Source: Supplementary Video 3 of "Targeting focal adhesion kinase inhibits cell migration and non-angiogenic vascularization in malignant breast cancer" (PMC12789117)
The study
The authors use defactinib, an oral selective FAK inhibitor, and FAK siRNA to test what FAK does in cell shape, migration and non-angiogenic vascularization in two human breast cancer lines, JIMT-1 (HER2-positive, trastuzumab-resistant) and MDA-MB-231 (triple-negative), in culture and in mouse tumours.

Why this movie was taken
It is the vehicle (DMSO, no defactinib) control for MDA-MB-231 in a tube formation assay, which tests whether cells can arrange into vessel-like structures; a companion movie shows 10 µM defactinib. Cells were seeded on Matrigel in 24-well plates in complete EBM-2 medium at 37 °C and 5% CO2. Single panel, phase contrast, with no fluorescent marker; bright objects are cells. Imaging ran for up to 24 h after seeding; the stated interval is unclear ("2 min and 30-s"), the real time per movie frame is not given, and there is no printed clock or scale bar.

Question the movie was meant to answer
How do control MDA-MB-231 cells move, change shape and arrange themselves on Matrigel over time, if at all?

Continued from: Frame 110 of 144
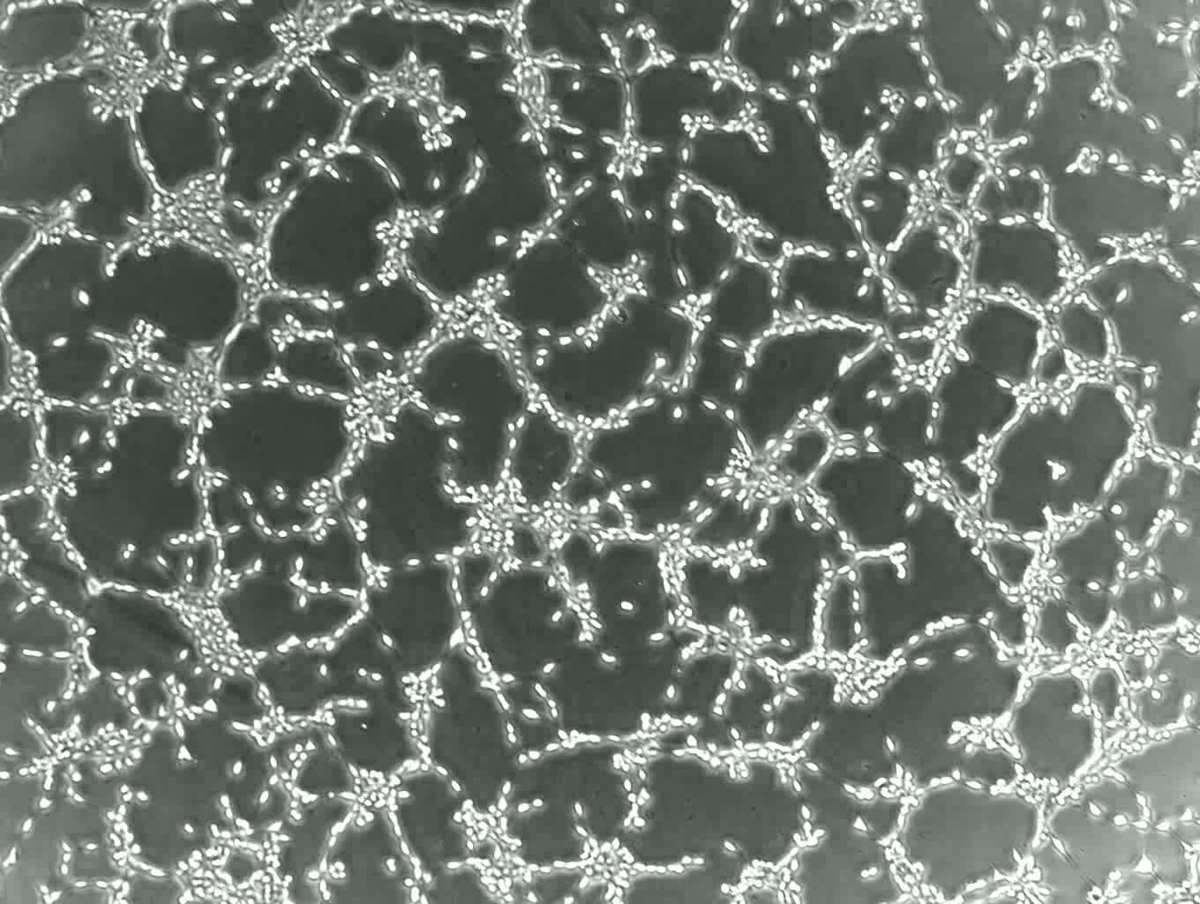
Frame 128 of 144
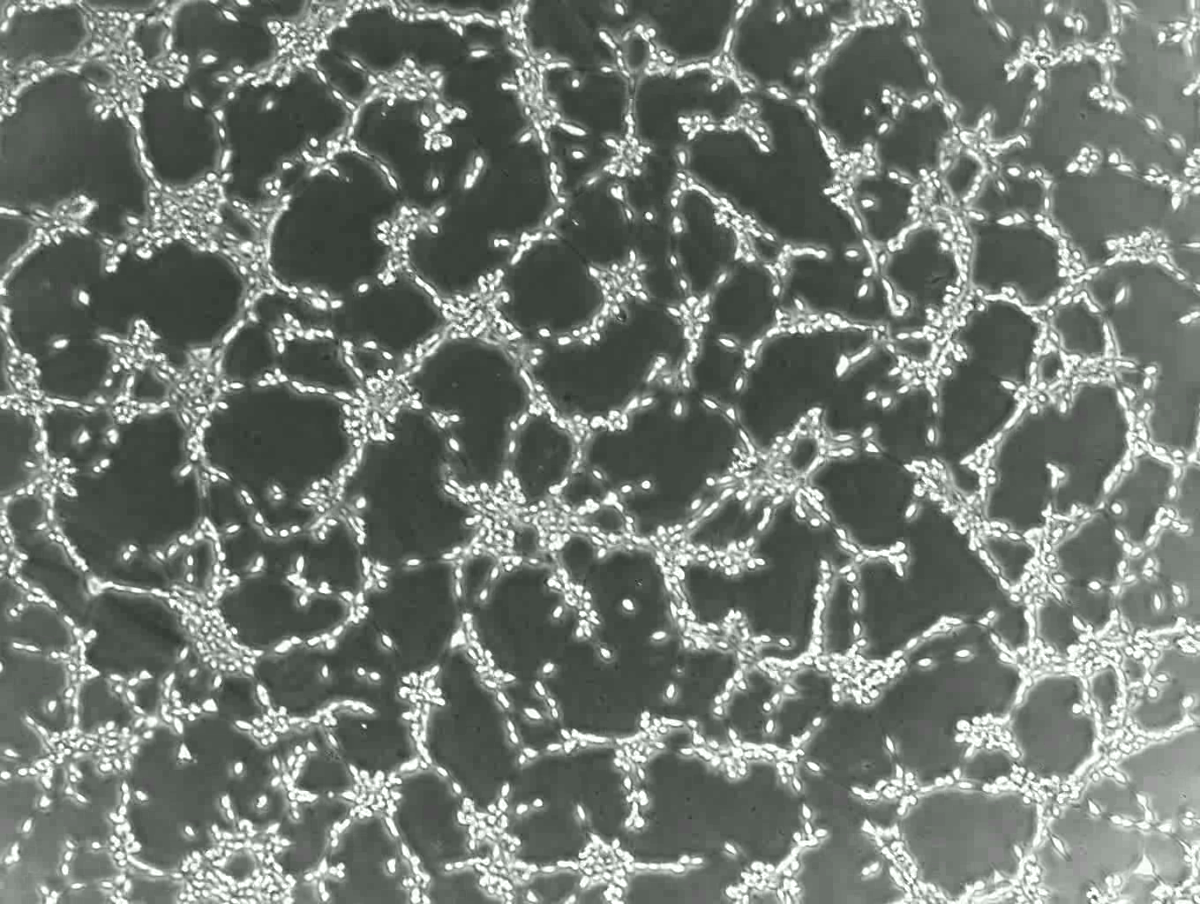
The MDA-MB-231 cells keep the network's large framework largely intact while redistributing themselves among its links, so it is mature but still dynamic. The loose row from the hub right of centre to its lower-left neighbour fills into a continuous cord, completing the link begun earlier, while that hub packs more tightly and its small upper opening shrinks. The loop between the central lower hub and the V-shaped cord also persists, although its right limb looks thinner.

Other connections weaken. Above and to the right of the hub right of centre, a short file of elongated cells that points toward it thins where it joins the arched cord and nearly parts from it. On the left flank of the central lower hub, the limb running downward thins to a few separate cells. Farther right, a long descending cord becomes slim and ends by frames 125–128 in a small rounded tip, apparently separated from the cells below. Local detachment followed by actomyosin recoil could explain these losses, as could cells crawling into better-populated structures.

A few dozen oval or spindle-shaped cells still sit alone in the gaps, hardly any of them round, and they move less than a cell diameter, so the remodelling continues to come mainly from cells already connected. FAK-dependent adhesion turnover may support this exchange, but this control alone cannot show that.

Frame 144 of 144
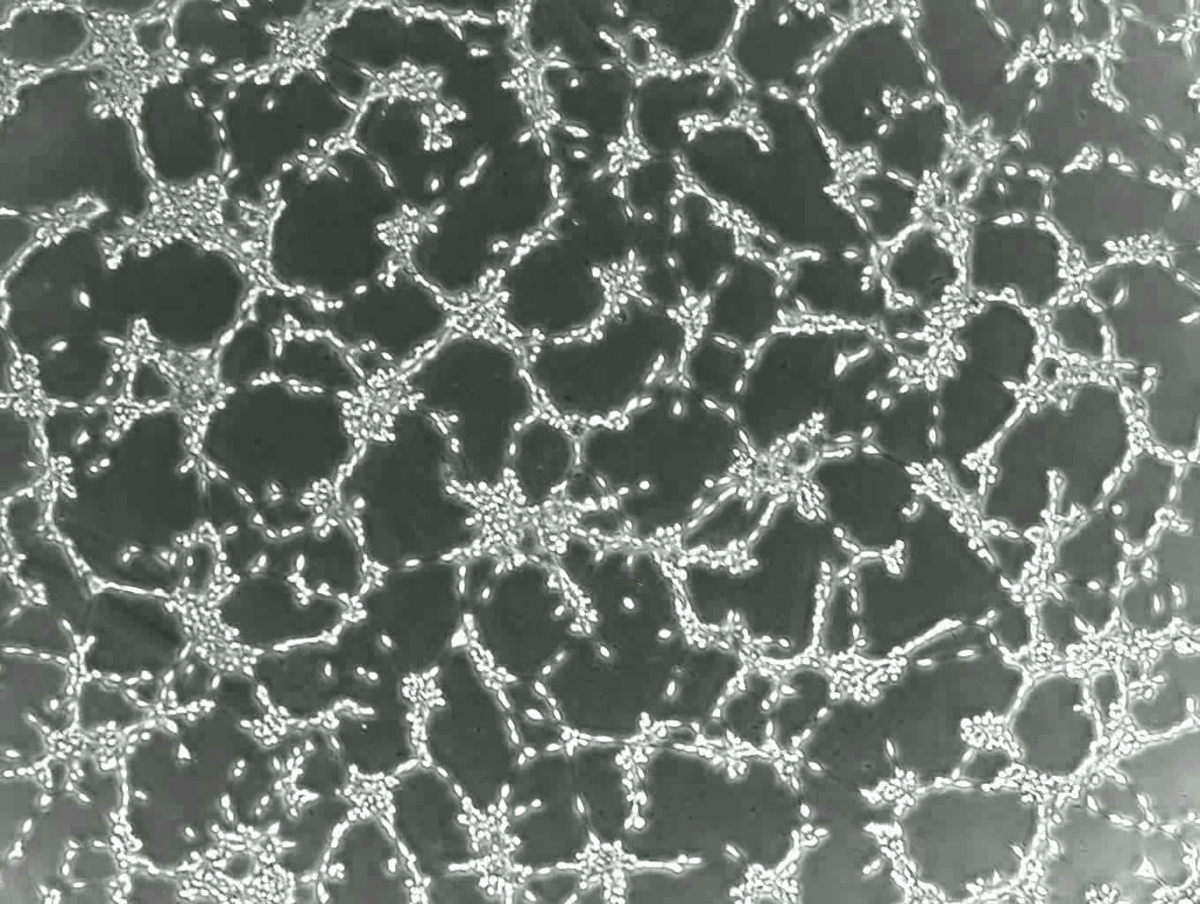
The MDA-MB-231 network ends the movie in a dynamic near-steady state: its main hubs and large gaps hold while cells keep reworking fine links. The hub right of centre packs inward and its small opening shrinks gradually, while the central lower hub stays a dense star with cells radiating from it and its old ring narrows to a remnant. The slim descending cord loses its rounded tip as its end breaks into separate cells beside the neighbouring small loop, so the detachment I described leads to local regrouping rather than simple recoil.

Weak links still give way. The bright cord toward the lower-right hub shortens and straightens, leaving a sparse gap at its far end, and the neck of the spur below the central lower hub draws into thin, stretched strands. Continuing contraction with adhesion turnover probably explains both.

Over the movie, control cells spread, align and form a persistent but remodelling network. FAK's contribution requires the defactinib comparison, and lumens or flow remain untested here.

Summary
MDA-MB-231 cells on Matrigel turn a scatter of separate spheres into a connected, persistent but remodelling network. Times are frame numbers, because the real interval is unknown; if the 144 frames span the full 24 h, each is about 10 min. At frame 1 nearly nine in ten cells are round and barely engaged with the gel. By frame 10 about two thirds are oval or elongated and many have joined patches, and by frame 24 spindle-shaped cells line up in cords between compact hubs. The cells then coarsen this mesh: around frames 24–56 weak bridges withdraw, gaps merge and loose rows condense. From about frame 74 to 144 most hubs and large gaps hold, movement slows, and cells make, thin, break and sometimes restore fine links while small rings shrink slowly.

Integrin adhesion to laminin, actin-driven crawling and actomyosin traction on gel and neighbours would explain this sequence. In endothelial cells, matrix recruitment by actomyosin force accompanies network formation on Matrigel, and on synthetic fibres blocking contractility prevents networks [PMC6327038]. In another study of MDA-MB-231 cells, FAK knockdown impaired networks on Matrigel, though its control networks regressed after about 4 h [PMC13362414]. No molecule or force is measured here, so the mechanism remains inferred.

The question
The movie clearly answers the descriptive question. Control cells do change shape, move and arrange themselves: they go from round (frame 1) to spread and spindle-shaped (frames 10–24), gather into hubs and aligned cords (frames 24–74), then maintain a network with reversible links (frames 74–144). Most cells join; a shrinking minority stays isolated, and nearly all of these elongate.

It answers only partly how they move. Crawling, mutual pulling and gel displacement cannot be fully separated without tracking cells and matrix, and speeds cannot be given without a time and length scale. The cords resemble vessels in plan, but lumens are untested. This control alone cannot show FAK's role. In the companion 10 µM defactinib movie about half the cells stay round and only short files and clumps form, so the drug-treated cells fail to spread and connect; that is one field each, and the drug may have other targets.

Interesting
1. Early contacts bias the pattern: local cell density at frame 1 predicts density at frame 10 strongly (correlation about 0.8) and at frame 144 still clearly (about 0.5, against chance below 0.1). Fairly sure of the link, less of its cause. Test with micropatterned seeding.

2. Dark strands span gaps from frame 10, and a dark wedge beside the lower-left hub persists into the last frame. Cells may strain the gel, and strained matrix may guide new links, as models of endothelial networks propose [PMC4133044]. Moderately sure of strain, less of guidance, since some strands could be cell processes. Test with embedded beads, labelled laminin, laser cutting of strands and myosin II inhibition.

3. Isolated cells are fewer and livelier than they look. Lone cells fall from about 95 at frame 1 to 64 at frame 24 and 33 at frame 144 (counting most of the field), and almost none is round at the end. Several appear to divide in place (frames 10–14 and 88–92), and one pair joins a spur (frames 62–74). So many probably lack a neighbour within reach rather than the ability to spread. In the defactinib movie the same count rises to about 150, about half of them round. Moderately sure; test with a division marker, viability dye and single-cell tracking, or by placing isolated cells against a cord.

